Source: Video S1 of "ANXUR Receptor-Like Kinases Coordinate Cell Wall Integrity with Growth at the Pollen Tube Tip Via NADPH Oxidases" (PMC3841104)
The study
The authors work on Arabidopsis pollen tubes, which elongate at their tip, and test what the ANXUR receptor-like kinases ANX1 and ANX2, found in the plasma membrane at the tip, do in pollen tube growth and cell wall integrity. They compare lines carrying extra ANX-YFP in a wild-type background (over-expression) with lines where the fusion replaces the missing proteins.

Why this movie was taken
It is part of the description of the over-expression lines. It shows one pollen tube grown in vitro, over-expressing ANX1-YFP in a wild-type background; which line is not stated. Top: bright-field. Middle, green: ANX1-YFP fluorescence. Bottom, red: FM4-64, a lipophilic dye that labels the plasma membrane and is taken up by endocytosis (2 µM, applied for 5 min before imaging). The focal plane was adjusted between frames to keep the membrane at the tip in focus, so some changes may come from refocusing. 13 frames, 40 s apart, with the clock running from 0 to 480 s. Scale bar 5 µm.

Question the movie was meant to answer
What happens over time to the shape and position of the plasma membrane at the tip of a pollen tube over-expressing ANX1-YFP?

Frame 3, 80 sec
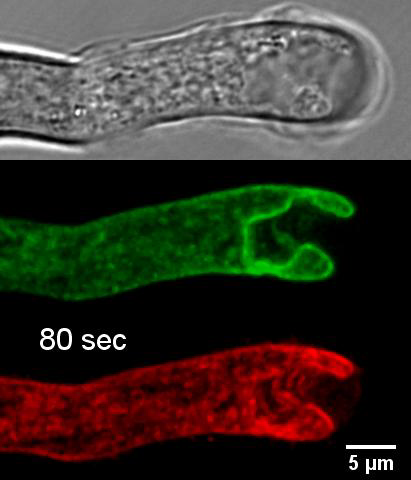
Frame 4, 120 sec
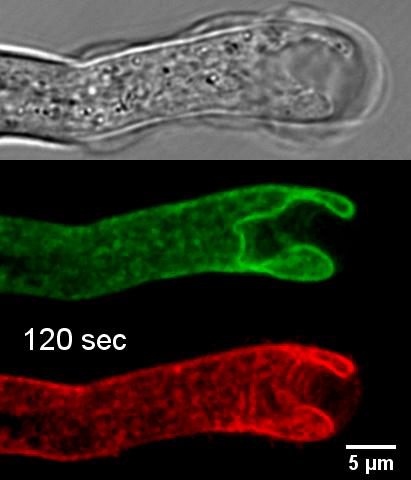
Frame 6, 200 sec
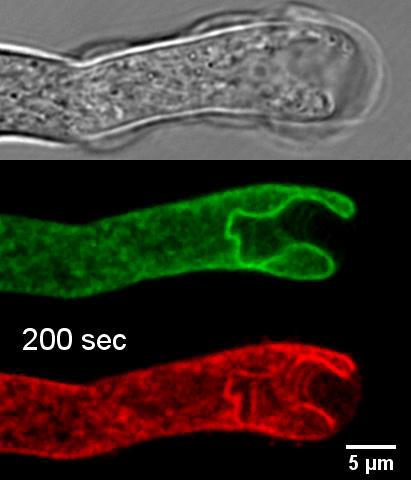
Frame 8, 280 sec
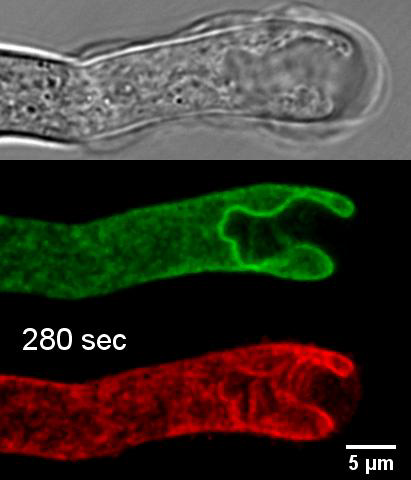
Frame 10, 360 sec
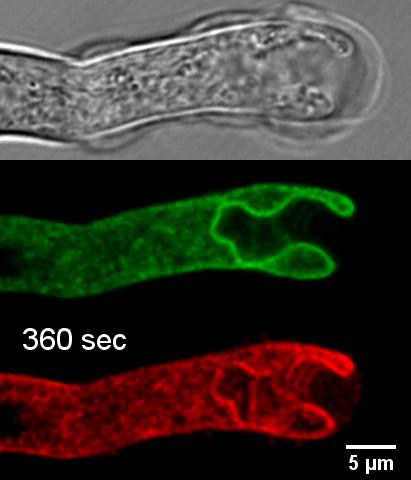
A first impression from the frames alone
Several roughly evenly spaced FM4-64 arcs are stationary and layered, possibly a record of earlier episodes. Seen: about three or four concentric arcs lie between the straight strand and the wall cap, clearest in FM4-64 and faint in ANX1-YFP. They keep their places while the floor moves. Inference: they may record earlier tip-membrane positions left by stop-and-go retreat or pulsed secretion before imaging began. Known: pollen tube growth and secretion can oscillate. Against a steady rhythm, the later retreat leaves no comparably bright new line. Folds of the upper-lobe membrane seen on a slant are an alternative.

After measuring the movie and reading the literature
Retreating pollen-tube membrane may leave stationary lines behind
In one stalled pollen tube whose tip membrane is growing inwards, five nearly stationary membrane-like lines stand in the wall material behind it; one of the five lies where the membrane stood when filming began and a second probably matches an earlier position, but how the lines form was not tested.

What these data cannot test comes first: there is no z-stack, no film from before the cup formed and no electron microscopy, so neither the form nor the cause of the lines is known. A regular rhythm was tested and not upheld. All evidence is from one Arabidopsis pollen tube over-expressing ANX1-YFP, whose tip membrane grows inwards and leaves a wall-filled cup.

The lines are real. Four arcs and a straight strand hold their places to about 1 px (0.1 µm) SD in frames 4-13 while the floor retreats 5.1 µm, although the third arc shifts inwards by up to 4 px. Band-passed pixels persist between frames (0.72 in FM4-64, 0.79 in YFP), against about zero in cytoplasm. ANX1-YFP marks the strand well (correlation 0.85) and the arcs partly (0.42), so membrane is likely but not certain. Steps outward are 2.1, 1.3, 0.9 and 1.0 µm: layered, not even.

Do they record earlier floor positions? For 1 of 5 lines there is direct support: the floor stands at 53 px in frame 1, then leaves, and a line stays at 53.7 px. Yet YFP resolves it only from about frame 4-5, and the focus changed meanwhile, so refocusing may have revealed a line already there. For one more line support is indirect. Fig 2A shows apparently the same tube earlier, with nested lines already outside a shallower floor. Registered by hand, that floor lies at about 85-88 px and its lines near 99 and 107 px, against movie arcs at 87, 96 and 106 px. Tube identity and order are inferred, and an error of about 1.2 µm would match the floor to the innermost arc instead. For the other three lines the origin is inferred.

Against a general rule, 5.1 µm of filmed retreat left one clear new line. The authors saw no regular oscillation of growth or calcium in wild-type tubes. YFP around the arcs falls from 42 to 12 grey levels while the floor does not decline in step, which could be ageing membrane, lost haze or a change of focus.

The chief rival is a terraced or folded, still-continuous membrane seen on a slant; the arcs join the upper lobe. Ledges could also preserve old positions, and the movie cannot separate these.

The paper shows the lines unmarked in Fig 2A and 2B, and the passages read do not mention them. The nearest later paper opened, on RALF4, reports invagination in 14 of 23 tubes and ANX1-YFP in membranous tip elements, not stationary layers in the passages read. No opened movie repeats the case (0 of 4). It is a modest lead from one tube.

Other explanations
A. Terraces or slanting folds of the still-continuous plasma membrane, seen above or below focus, with no record of past position (about 25%). For: arcs join the upper lobe and the diagonal margin; focus was adjusted; no z-stack; outer arcs shift by 1-4 px. Against: strand at the frame-1 floor; Fig 2A match. Ledges that do preserve past positions are counted with the favoured reading.
B. Wall layering or stain without membrane (about 8%). For: FM4-64 faintly marks the wall cap; YFP at the arcs is weak and falling, so bleed-through or haze is not excluded. Against: YFP lines are clearer in Fig 2A and present at the strand (correlation 0.85).
C. Compression, sharpening or noise (under 3%). Against: curved lines, persistence, controls near zero.
D. Regular secretory rhythm as the cause (about 5%, a sub-case of the favoured reading). Against: uneven steps, 1 clear new line in 5.1 µm; the paper saw no regular oscillation of growth rate or calcium in wild-type tubes. Sampling at 40 s cannot exclude fast pulses.

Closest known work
Nearest: PMC3841104 (source; passages read, Figs 2 and S3 viewed): same tube, inward growth and pectin deposits; the lines are visible but undescribed in what I read.
PMC11591785 (opened in passages, figures not seen): RALF4 gives invagination in 14 of 23 tubes, excess membrane and wall at the tip, and ANX1-YFP in FM4-64-positive 'membranous elements'. Same receptor and outcome; no stationary nested lines or position record in the passages read.
PMC5293803 (opened in passages): apical wall thickening when growth slows and secretion continues; no left-behind membrane in passages read.
PMC9781077 (abstract opening only): fungal plasma-membrane macroinvaginations of tubular and lamellar origin, FM4-64 analogue; no retreating tip.
PMC5627395 (abstract opening only): spermine alters the apical wall of pear pollen tubes.
Left as new: near-stationary nested membrane-marked lines behind the inward-growing membrane, one at its frame-1 position, in 1 tube.

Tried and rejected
A first FM4-64/YFP comparison used a wrong panel offset (sign error) and gave -0.26 in the arcs; corrected, it is 0.42. YFP rows in checks carry that offset (10 px in y), including the YFP arc-box, floor and strand values. Even spacing and a regular rhythm were tested and not upheld. The vacated zone held only the strand and one doubtful weak peak near 38 px. No other opened movie has an invaginated tip. Eight literature searches found no description; open-access papers only, and the PIP5K papers cited by the source were neither found nor read.

